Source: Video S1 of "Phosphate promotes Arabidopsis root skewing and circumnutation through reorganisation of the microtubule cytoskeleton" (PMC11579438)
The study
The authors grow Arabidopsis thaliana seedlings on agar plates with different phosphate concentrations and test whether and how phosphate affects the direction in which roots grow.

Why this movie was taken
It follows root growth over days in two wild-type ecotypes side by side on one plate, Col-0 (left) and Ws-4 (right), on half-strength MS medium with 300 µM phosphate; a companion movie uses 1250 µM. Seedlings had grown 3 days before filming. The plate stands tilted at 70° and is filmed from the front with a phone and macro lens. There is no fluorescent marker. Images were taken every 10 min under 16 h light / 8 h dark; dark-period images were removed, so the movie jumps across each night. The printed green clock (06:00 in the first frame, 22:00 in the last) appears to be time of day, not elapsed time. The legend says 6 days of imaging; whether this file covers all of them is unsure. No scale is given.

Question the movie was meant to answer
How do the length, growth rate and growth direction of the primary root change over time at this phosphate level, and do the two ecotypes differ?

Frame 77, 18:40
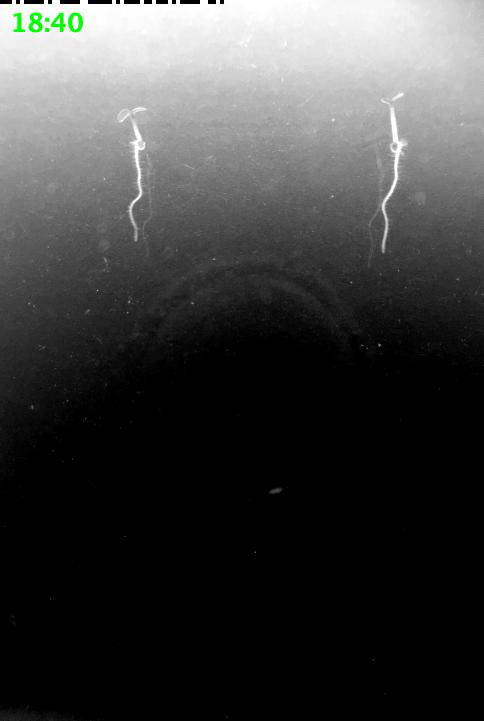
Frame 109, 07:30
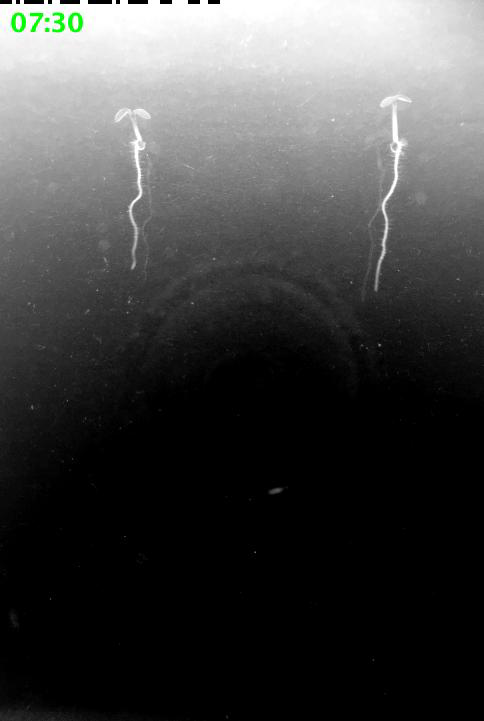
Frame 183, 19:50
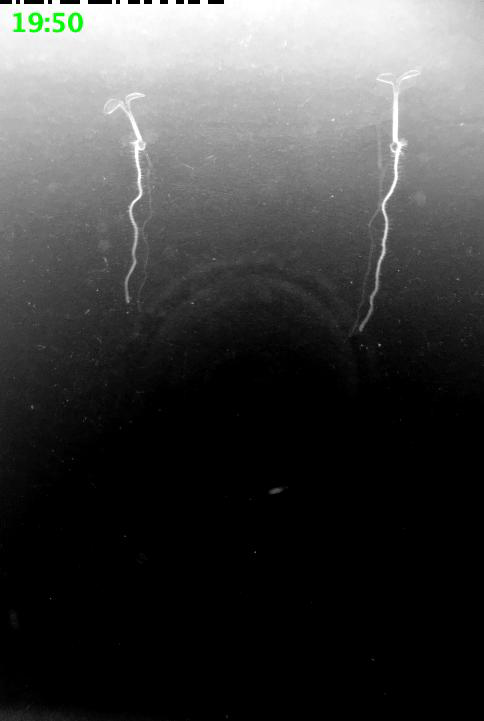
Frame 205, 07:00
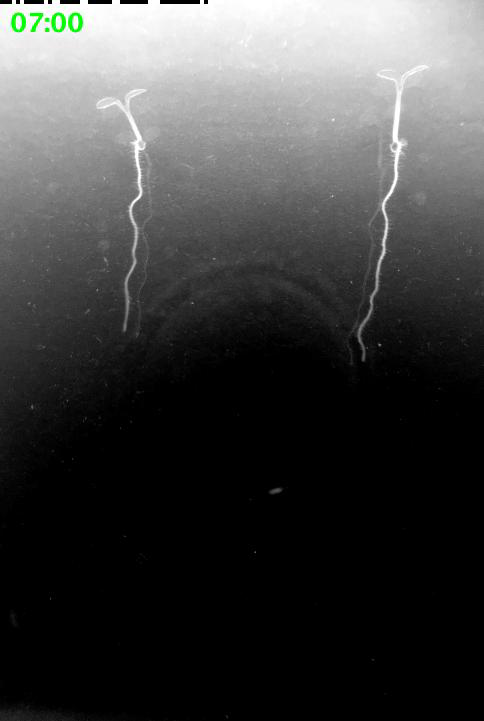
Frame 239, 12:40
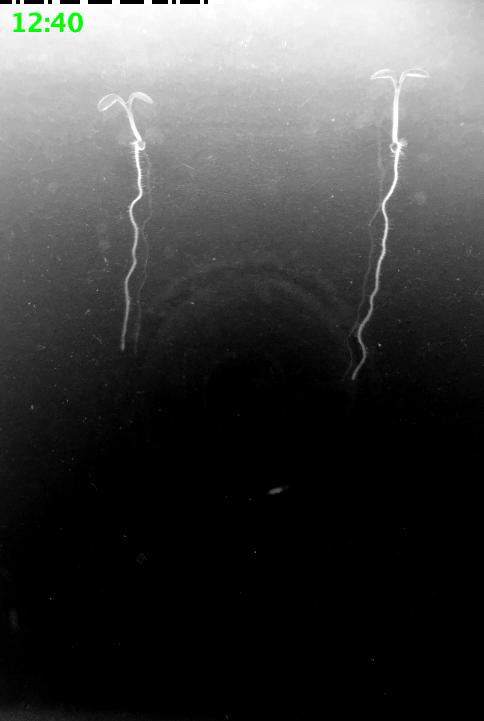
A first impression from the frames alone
Ws-4 steering may follow time of day: near vertical around midday, veering toward Col-0 later in the day. The Ws-4 tip crosses or approaches vertical soon after 13:00 on day 1, about 12:30 on day 2, 09:30 to 12:00 on day 4, after about 12:10 on day 5 and 13:00 to 16:30 on day 6. Each time it then turns toward Col-0 in the afternoon or evening. Day 3, when the lean persists all day, is a clear exception, and on the fifth night the root also corrects in darkness. The drift falls roughly when the cotyledons begin to rise. The notes mention a possible daily influence on corrections but do not line up all the days. It is a guess that a daily change in growth pace, auxin supply, temperature or humidity shifts the balance between gravitropism and the sideways drive. A free-running wave with a period near one day would look similar.

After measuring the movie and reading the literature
Root steering: daily rhythm or chance waving?
One filmed root turned sideways between midday and early evening on all six days, but its waves have no steady 24-hour rhythm and three other roots did so less consistently, so chance waving remains the simplest reading.

A root growing down tilted agar waves from side to side while drifting to one side. The first reader thought the Ws-4 root stood near vertical at midday and veered toward its neighbour later, as if the day steered it. The decisive tests (many seedlings, night imaging, shifted light, clock mutants) cannot be run on these movies.

What is seen: I measured tip lean every 10 min. In this one root the lean is further left at 18:30 than at 12:30 on 6 of 6 days, by 2 to 24°; three of those changes are 4° or less. Five of six days have their least lean between 11:00 and 15:40; day 3 does not. By 20:30 the count is 5 of 6, and the root reverses strongly in two nights.

Is it daily? Evidence is mixed. Against: a 24-h wave explains 1% of the variance, the strongest periods are 32.5 and 18 h, left peaks are 8 to 28 h apart, different days' light-period profiles do not correlate (mean 0.03), and the root's daily profile is no stronger than chance (p=0.50; 0.23-0.27 from light-period data only). For: the afternoon left turn is unlikely by random shifting in this root (p=0.043) and across four roots (16 of 21 root-days, p=0.021), and a pooled light-period profile gives p=0.014-0.022. These are weakened by dropping the root that suggested the window: 10 of 15, p=0.149 for the turn, and 0.032-0.063 for the light-period profile, 0.21 with interpolated nights. Ending the window at 20:30 also removes significance (14 of 21, p=0.117). No correction was made for the windows tried. Power is modest: a 10° daily wave is found in about half of trials.

In Video S2, Ws-4 turns left from 12:30 to 18:30 on 4 of 4 usable days and Col-0 on 3 of 5; to 20:30 these are 2 of 4 and 3 of 5.

The source paper already reports waving followed by skewing, with Ws-4 skewing day and night and Col-0 mostly in darkness. Its mean Ws-4 angle in Fig. 4e shows no afternoon veer by eye, though it is a whole-root angle. An earlier spaceflight paper states that waving has near-circadian periodicity and may be influenced by circadian rhythm. All that would be new is the alignment to clock hour.

I judge ordinary waving about 70% likely. A weak shared daily modulation is about 20%. Cause is untested: cotyledon rise shows no fixed order with the root turns on days 2-4, and no auxin, temperature or gravitropism measure exists here.

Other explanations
1. Weak daily (light-entrained) modulation shared by several roots, under the waving: ~0.20. For: pooled p values above; S2 mean lean night vs day 28.8 vs 13.8° in Col-0 and 48.5 vs 38.8° in Ws-4, S1 Col-0 7.5 vs 5.2°. Against: discovery root is reversed, 16.0 vs 20.4°; tests without it are 0.03-0.21; two-root groups p=0.27 and 0.33.
2. The finding as written, a daily shift in the gravitropism/sideways balance in Ws-4 itself: ~0.05. For: 6 of 6 and 4 of 4 days direct, 9 of 10 from paths, p=0.026. Against: mean change p=0.115, to 20:30 only 7 of 10, p=0.182. No gravitropism, auxin, temperature or humidity measure exists.
3. Cotyledon movement drives the turn: ~0.02. Top of the shoot starts rising at about 10 h on d2, 12-14 h on d3, 14-15 h on d4; root minima are 13:00, 08:30 and 11:00, so no fixed order. d5-6 not measurable (clipped); hypocotyl growth is mixed in.
4. Artefact of tracking, drift or lighting: ~0.03. Bends persist in the final root shape.
5. Plate marks or ring deflecting the root: untested; could explain single kinks, not a daily pattern.

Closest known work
Nearest: PMC3556330 (passages opened): two Arabidopsis cultivars including Col-0 on the ISS and ground; states that waving has 'a near-circadian periodicity' and that waving and skewing are thought to be influenced by circadian rhythm. Same: the idea of near-daily waves. Left as new: only the alignment of tip angle to clock hour, which four roots do not establish.
PMC11579438 (source, opened): waving, skewing and a day/night statement in these same plants; no clock-hour tip angle found.
PMC3533921 (opened): commentary defining waving as regular periodic change in direction.
PMC9187721 (passages opened): friction and buckling model of waving, wavelength depends on tilt.
PMC5286820, PMC3276130 (openings only): WS skews and waves on tilted agar.

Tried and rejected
First tracker stuck at a kink in S2 Ws-4 and jumped at dust marks; replaced by masked dynamic programming. The mask cut Col-0 S1 day 2 short; fixed for checks path series, but the direct angles for that day used in checks come from the short track. S2 Ws-4 days 5-6 excluded (root crossing), S2 Col-0 after about 17:00 on day 6 excluded (leaves the frame). Paths and direct angles differ by about 2 h in lag; a lag of 5 or 7 px was used. Same-plate Ws-4/Col-0 correlation 0.36, not tested. The light-only rotation test in a check treats days as independent; the root-level version is in a check. My first draft tested only 24-h profiles with interpolated nights and called the idea unsupported; light-only and window counts softened this. Nine literature searches; no paper aligning primary-root tip angle to clock time was found.

